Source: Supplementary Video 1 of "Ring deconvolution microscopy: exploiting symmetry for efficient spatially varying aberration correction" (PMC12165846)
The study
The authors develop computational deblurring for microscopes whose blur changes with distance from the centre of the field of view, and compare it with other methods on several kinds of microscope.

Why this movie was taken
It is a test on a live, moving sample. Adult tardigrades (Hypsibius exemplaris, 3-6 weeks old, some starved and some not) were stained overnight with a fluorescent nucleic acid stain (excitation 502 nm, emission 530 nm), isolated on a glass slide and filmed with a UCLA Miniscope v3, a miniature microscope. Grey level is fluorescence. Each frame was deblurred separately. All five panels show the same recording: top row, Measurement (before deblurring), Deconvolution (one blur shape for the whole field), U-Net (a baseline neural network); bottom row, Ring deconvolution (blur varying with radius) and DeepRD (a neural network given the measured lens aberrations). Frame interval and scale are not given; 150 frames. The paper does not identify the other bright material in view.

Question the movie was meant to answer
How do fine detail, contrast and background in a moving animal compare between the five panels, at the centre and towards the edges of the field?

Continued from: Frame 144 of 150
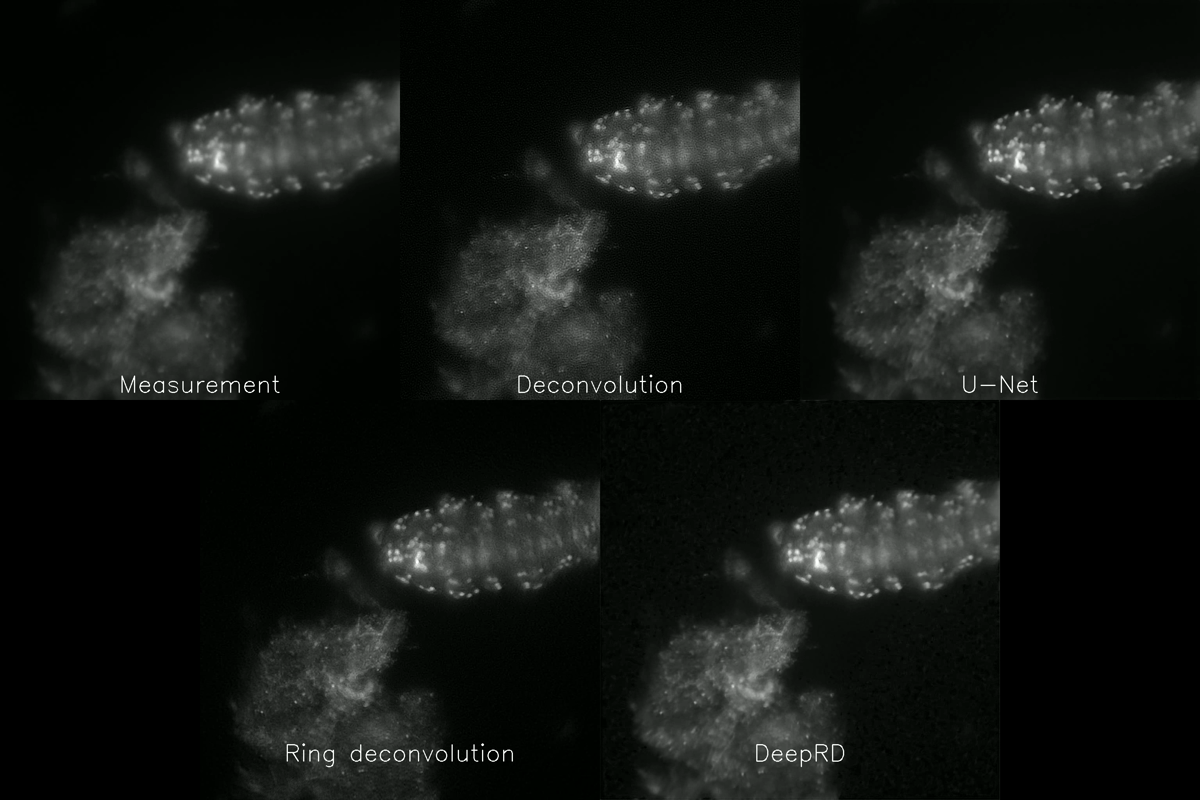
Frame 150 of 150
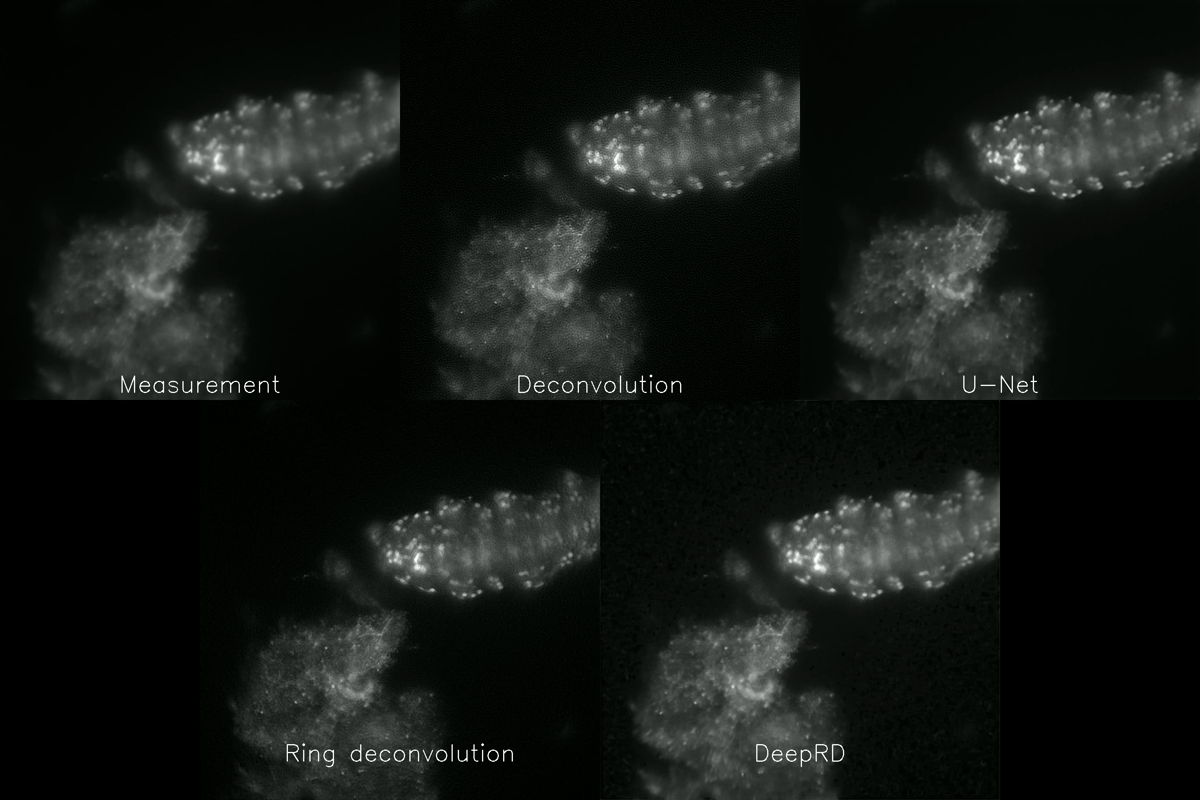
The tardigrade ends the recording by bending its forward trunk toward the scalloped flank, gradually, while its rear tip stays nearly fixed. The opposite margin swings the same way near the field edge, so the trunk itself is turning. Longitudinal muscles on the scalloped side are probably shortening again, although legs beyond the field could be pulling.

The foremost bump rises from a low shoulder into a narrow, nuclei-tipped projection and shifts slightly forward as the dip behind it deepens, while the two legs nearer the rear barely move. Probably this foremost leg is being extended or turned into profile, continuing the stepping on this flank while its neighbours stay down, though no claws show.

The angular patch at the rear loosens into separate stained bodies without much rear movement, so a slight roll, depth change or internal displacement is likely. DeepRD and Ring deconvolution separate these bodies and the marginal nuclei better than Measurement, though the projection at the field edge remains hazy.

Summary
A tardigrade moves by pulling muscles against a cuticle-bound, pressurised body cavity: from other work, longitudinal muscles shorten one flank, fluid pressure restores length, and leg muscles swing unjointed legs back and forth (PMC6837179). Muscles and pressure are unlabelled here; nuclei and other stained tissue reveal how the body deforms.

The animal began bent beside an unidentified stained mass, curled by frame 3, then straightened and advanced, clearing the mass by frame 14. From frames 14 to 20 two nuclei-bearing corners held their places on the slide while the front of the trunk moved on, as planted legs would. It reversed its bend by frame 20, and its leading end left the field by frame 24. Bending past straight suggests active contraction on the new concave side, not just elastic recoil.

After about frame 30 it gained no ground but kept stepping. On the concave flank the rearmost visible leg swung forward six times between frames 20 and 76, about every eleven frames and by roughly a tenth to a seventh of the body length. Legs ahead of it swung too, at frames 33 to 35 just after it, in a back-to-front wave. From about frame 93 the visible steps were on the other flank (93–98, 105, 120–131 and 131–140), and a hind leg probably withdrew and re-extended twice. Meanwhile the trunk flattened, bent at frames 52–53, and relaxed again from about frame 86. No claws were resolved. The direction of travel and the rear-facing hind pair make the leading end probably the head.

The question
The movie answers it partly. Near the centre (frames 1 and 11), all the processed panels separate marginal nuclei better than Measurement. Deconvolution adds the most grain; U-Net and DeepRD are smooth and look much alike; Ring deconvolution gives the strongest fine contrast with moderate grain. Toward the edge (frames 38, 90 and 150), Ring deconvolution, DeepRD and U-Net bring out nuclei that Measurement leaves hazy, but Ring deconvolution adds fine streaks and blur remains. Backgrounds are dark in most panels, grainy in Deconvolution and mottled in DeepRD. Changes in depth and the lack of a sharp reference prevent judging which detail is true. The leg cycle can be followed equally well in Measurement, so deblurring sharpens the cells more than it changes the account of movement.

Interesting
Rhythmic steps moved the trunk forward early but not after frame 30. Loss of grip on glass is plausible, since these animals often slip on agarose that is too stiff (PMC11410187); an obstruction beyond the field, or a hind-leg hold, could also do it. My confidence is moderate that propulsion failed and low about why. Filming claws from the side on glass and on soft gel, with the whole animal in view, would tell.

Visible stepping was on one flank at a time. The animal may have been turning, or it may have rolled so that only one row of legs was in profile; the changing internal pattern makes rolling likely. In the companion recording of another animal, nuclei-tipped lobes on one flank swing in the same way. Fast volumetric imaging of all eight legs would separate these.

Regular transverse bands persist through bending (frames 38, 90 and 150), spaced more closely than the legs. They could be rows of epidermal cells, folded body wall or gut. I am confident only that they belong to the animal. The stained cluster near the rear is also unidentified: storage cells, ovary and epidermal nuclei are all possible, and rolling could explain its changes. Confocal sections with nuclear and membrane stains would tell.

